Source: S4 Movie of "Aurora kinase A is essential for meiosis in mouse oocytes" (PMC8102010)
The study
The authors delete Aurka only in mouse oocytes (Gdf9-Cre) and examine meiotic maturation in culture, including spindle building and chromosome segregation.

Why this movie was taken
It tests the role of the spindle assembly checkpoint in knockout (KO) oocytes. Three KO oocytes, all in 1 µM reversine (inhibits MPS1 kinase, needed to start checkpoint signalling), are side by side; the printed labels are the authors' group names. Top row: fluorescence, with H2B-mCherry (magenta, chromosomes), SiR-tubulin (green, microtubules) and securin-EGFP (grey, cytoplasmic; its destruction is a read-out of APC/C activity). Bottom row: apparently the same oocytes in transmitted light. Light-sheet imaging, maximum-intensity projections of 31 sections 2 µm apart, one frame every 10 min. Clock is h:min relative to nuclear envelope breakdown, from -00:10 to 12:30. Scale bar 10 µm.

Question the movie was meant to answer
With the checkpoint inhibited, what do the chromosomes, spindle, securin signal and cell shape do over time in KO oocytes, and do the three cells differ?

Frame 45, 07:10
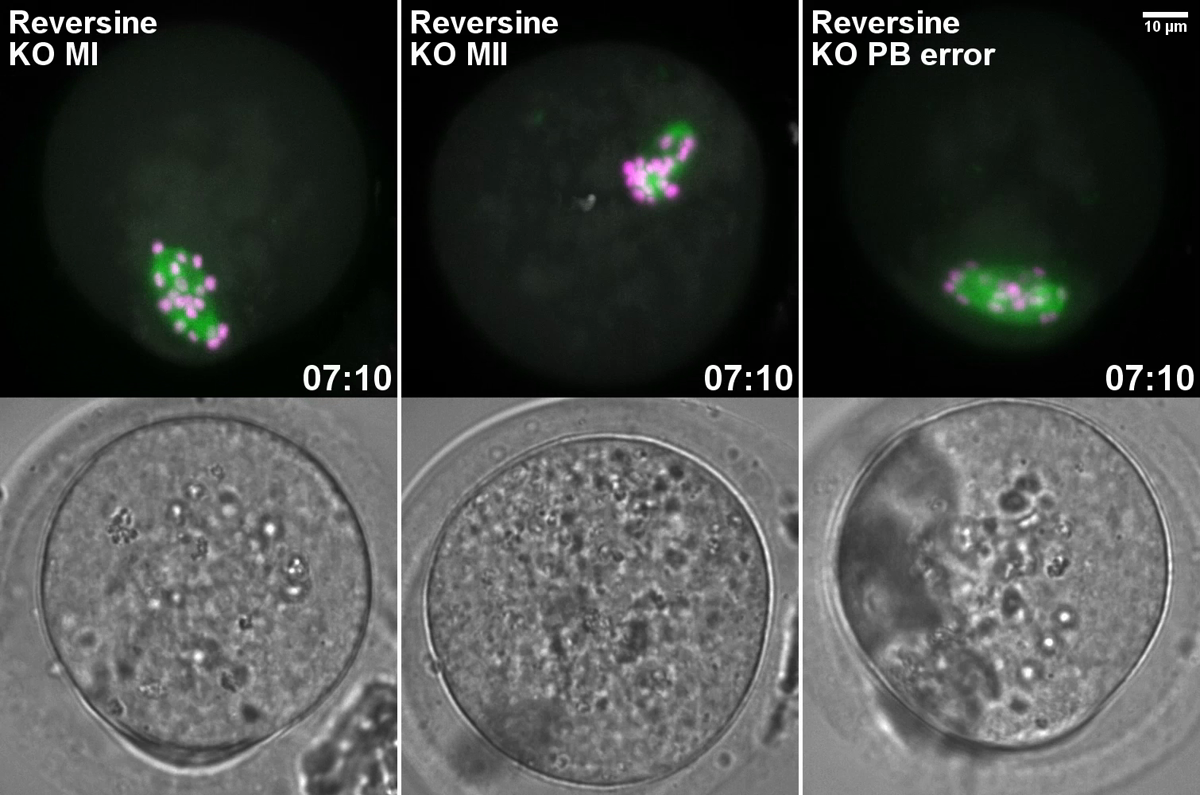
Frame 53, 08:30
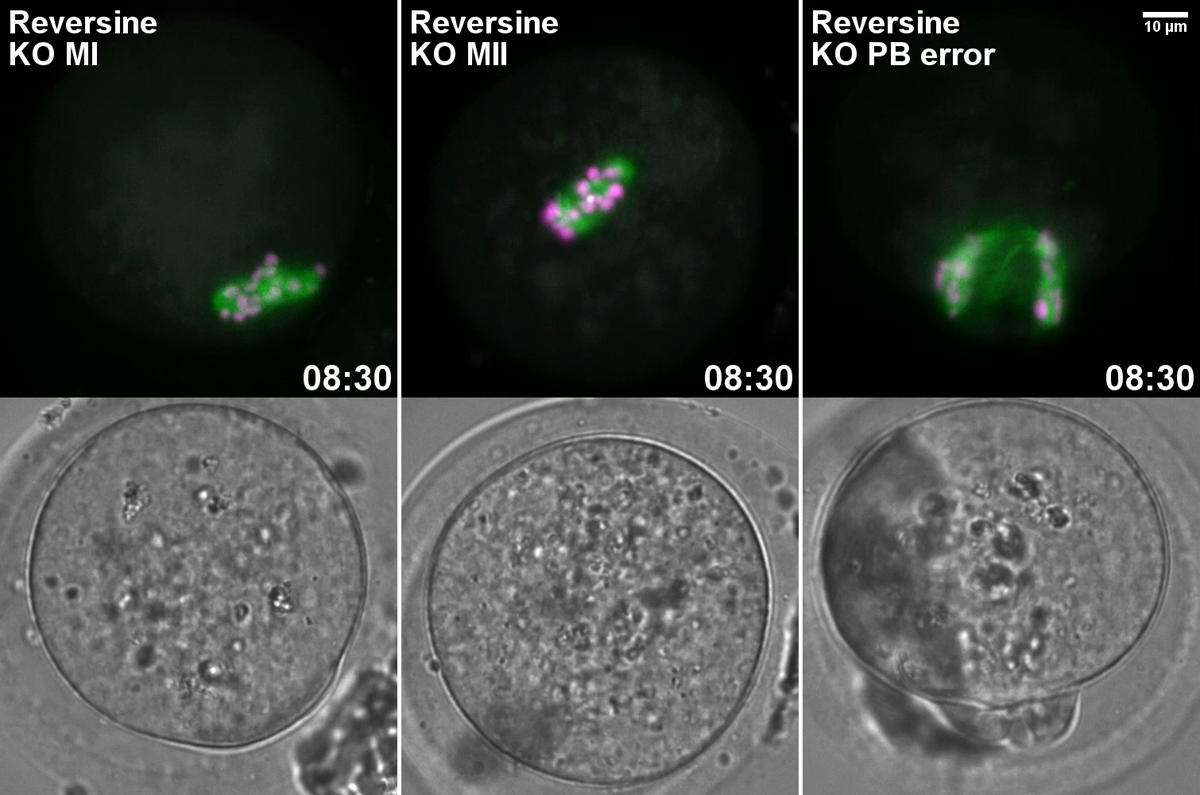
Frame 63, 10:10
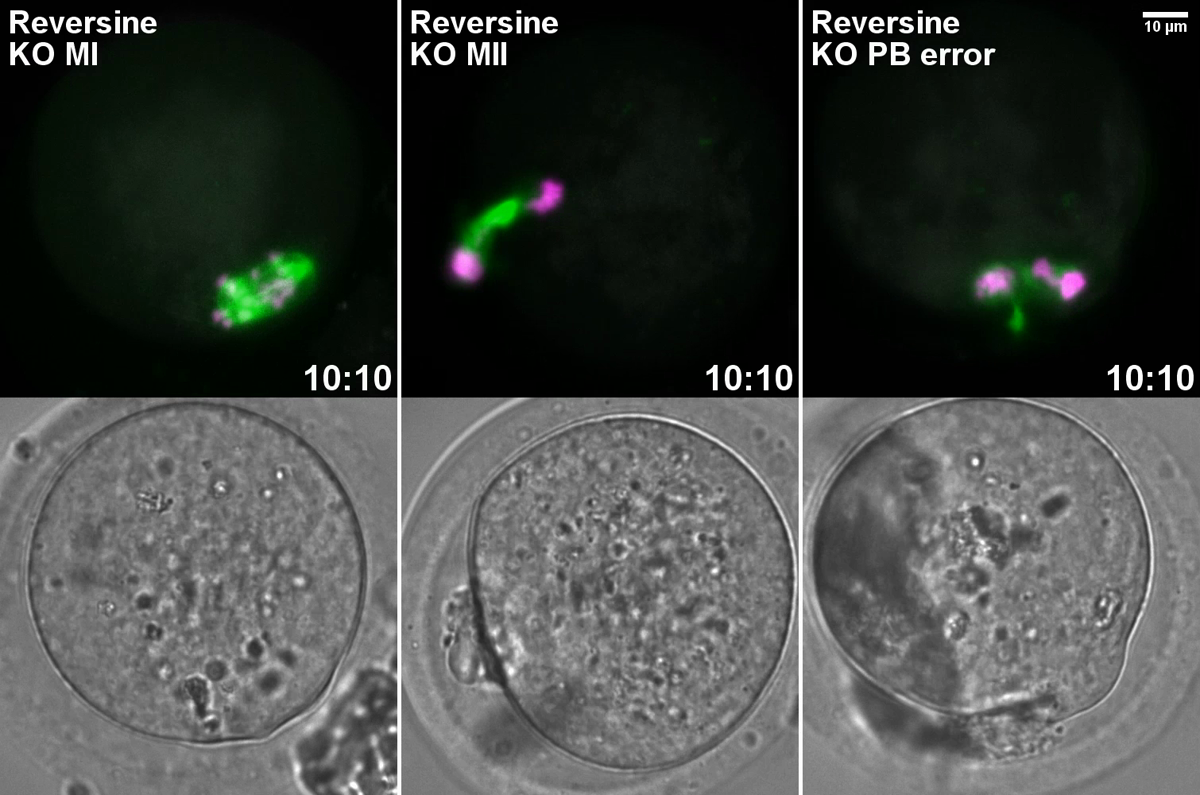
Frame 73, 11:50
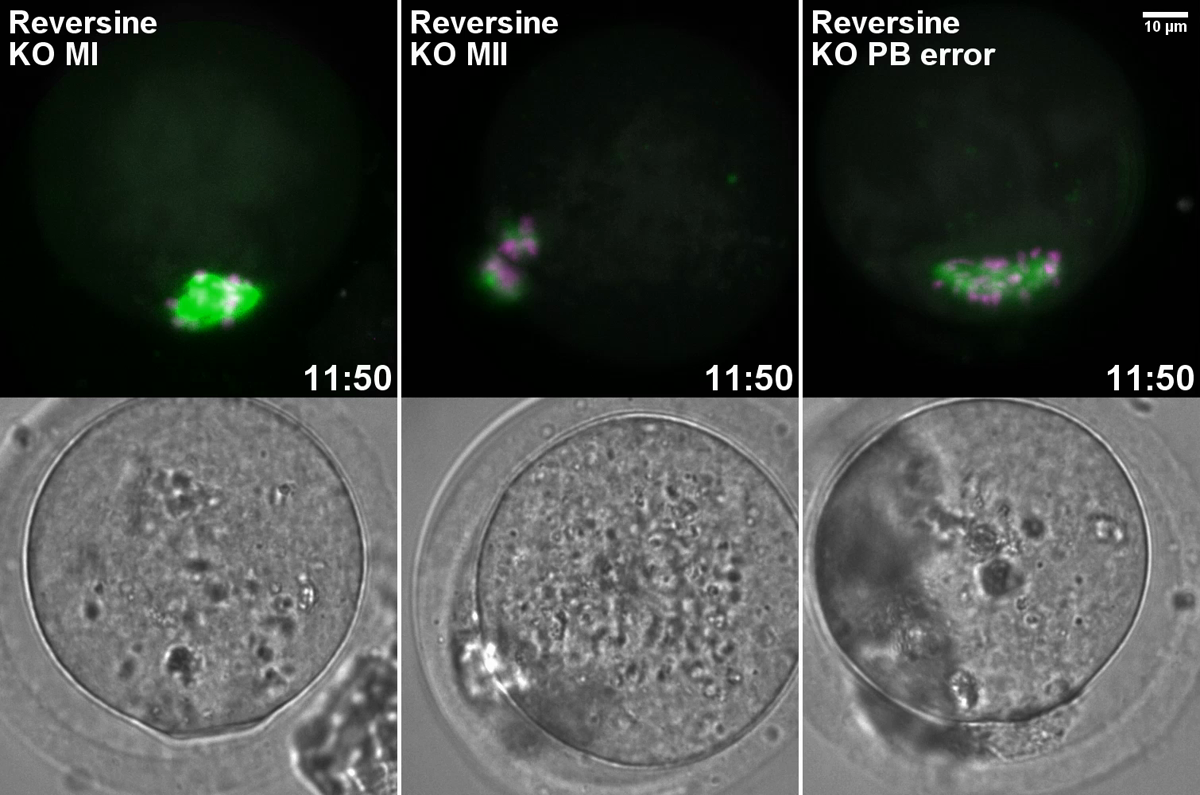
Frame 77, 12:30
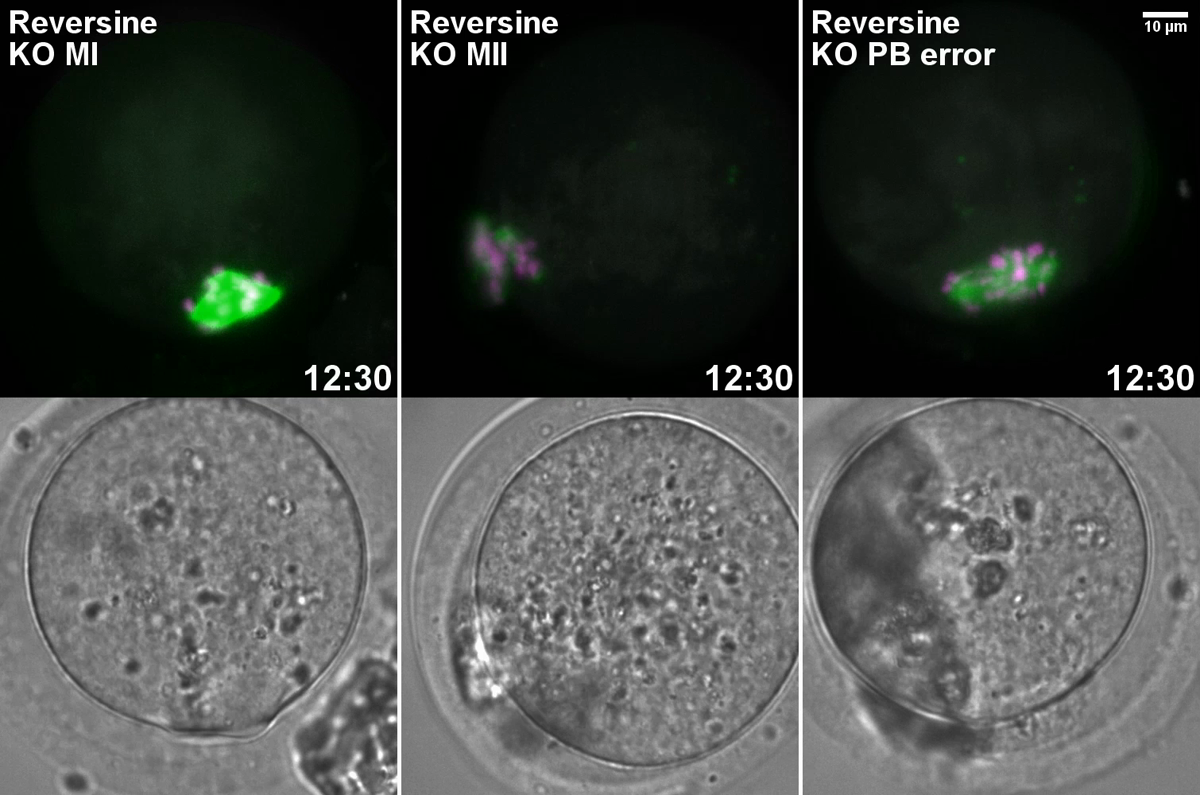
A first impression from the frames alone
An anaphase-like separation is undone and one spindle is rebuilt. Seen: two compact H2B sets stand well apart at 08:30-09:50, draw closer by 10:10, and share one elongated spindle by 10:40, with many small bodies strewn along it. A small polar body without visible H2B remains. Known: anaphase is normally made irreversible by cohesin cleavage and by partitioning of the two sets. Inference: the ring cut off cytoplasm only, CDK1 rose again before the sets were partitioned, and the egg entered a meiosis II-like state with all its chromosomes, a possible route to a diploid egg. Alternatively, incompletely cleaved cohesion pulled the sets back together.

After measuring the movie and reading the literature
Separated egg chromosomes rejoin after failed cell division
In one mouse oocyte lacking Aurora A and with its checkpoint blocked, the chromosomes separate into two sets, the bulge meant to carry one set away is drawn back, and both sets rejoin on one spindle, much as already described in other mouse oocytes whose cytokinesis fails.

What cannot be settled first: no chromosome spreads, cohesin, cyclin B1 or 3D data are available, and only one oocyte of this class is shown. Homolog separation, ploidy and a meiosis II state are therefore untested.

When an oocyte divides, one set of chromosomes should leave in a small polar body. In the third oocyte of this movie (1 of 1 labelled PB error) that fails, and the separation is undone.

The first reader's observation is correct. The chromosomes part between 08:10 and 08:20, stand 26.6 µm apart at 09:20-09:30 with no H2B between them, and compact into two masses joined by a midzone-like bundle. They then approach: 19.1 µm at 10:00, 12.2 at 10:20, one array by 10:30. The masses loosen into separate bodies along one spindle that lasts to the end. No splice is evident.

Transmitted light suggests why. A two-lobed protrusion appears at 08:30, with one chromosome set over its right lobe. The lobes flatten from 09:20 and leave a small fragment without visible chromosomes. So the simple picture of a ring cutting off only cytoplasm is not right: a bulge that overlay one set was drawn back.

The best explanation is anaphase I, failed cytokinesis, and both sets retained in one cell. Supporting measurements are weak. Cytoplasmic grey signal recovers (11 to 20) while it keeps falling in the arrested oocyte. Summed H2B is about the same before and after, but it swings in between and falls in 'KO MII' although both its sets remain. Spot number rises as in WT, but drops after anaphase in 'KO MII' and barely rises in WT Rev, so it cannot tell dyads from bivalents. Uncleaved cohesin and overlap in projection are less likely but not excluded; overlap probably explains the apparent merging in 'WT Rev' and 'KO MII', which I do not count.

The paper scores this outcome: some knockout oocytes 'had cytokinesis failure and retracted the polar body into the cytoplasm' (Fig 7F). S6A Fig prints this oocyte at 12:20 with one array. It does not describe the rejoining. That step is known: in Spire1/2-depleted mouse oocytes, anaphase without cytokinesis is followed by two spindles fusing into a joined metaphase II spindle, giving a diploid egg (PMC3128265). What is left as new is the setting, in one cell, and the cause of the failure (AURKA loss, reversine, spindle orientation, imaging) is untested. A real event, largely known; interest is low.

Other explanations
1. Overlap in projection (about 7%). For: maximum projections; in this dataset overlap can mimic merging ('KO MII', 'WT Rev'). Against: both sets loosen into bodies along one tubulin array for 2 h while it moves, and no chromosome-bearing polar body is left in view.
2. Uncleaved cohesin pulled the sets back (about 8%). For: chromosome threads trail from both sets at 09:00-09:50; the spot count cannot exclude bivalents. Against: the gap first holds no H2B, the sets compact, and they start to return only about an hour after full separation, alongside retraction. Some uncleaved bivalents could coexist with the main explanation.
3. The spindle split with intact bivalents, no anaphase (about 3%). Against: securin signal already low, compaction, midzone-like bundle, cytokinesis attempt. Spreads would be needed to exclude it.
4. Splice, focus or display artefact (about 2%). Against: continuous intermediate frames.
Cause of the cytokinesis failure is untested: AURKA loss, reversine, a spindle lying parallel to the cortex, or imaging damage.

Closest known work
PMC3128265 (opened), Spire1/2 depletion in mouse oocytes. SAME: anaphase I proceeds, cytokinesis fails, then 'two separate spindles formed and finally fused with each other to create a joined metaphase II spindle, resulting in a diploid instead of a haploid egg'. DIFFERS: there 68% (n = 90) failed to assemble a furrow, because of lost actin nucleators; here a protrusion forms and retracts, in one Aurka KO oocyte in reversine, and two separate complete spindles before joining are not clearly seen. Left as new: only the setting, n = 1.
PMC8102010 (opened), the source: reports the retraction and prints the final single array.
PMC6168559 (opened): protrusions recede when the spindle collapses before extrusion is complete; no joining in the passages read.
PMC3878103 (opened): MKlp2 inhibition blocks polar body extrusion, with telophase I arrest; no joining in the passages read.
PMC2765619 (opened) and PMC10979585 (opened): nothing on this in the passages searched.
PMC11461192 (not opened): Aurora kinase knockout combinations.

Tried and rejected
First H2B measurement included the printed labels; discarded and redone with a tighter crop.
Frames 51 and 54 of 'KO MII' were upset by distant objects (a check or 18) and are not used.
'WT Rev' and 'KO MII' as further cases: rejected as unproven because of likely overlap.
Summed H2B as proof that no chromosome was lost: downgraded, since it swings 0.23-0.43 M during anaphase and falls in 'KO MII' with both sets still visible.
Spot counts as a test of dyads or bivalents: mixed controls, maximum 27 of an expected 40 bodies, so no conclusion.
Ten literature searches. All 40 calls are used.

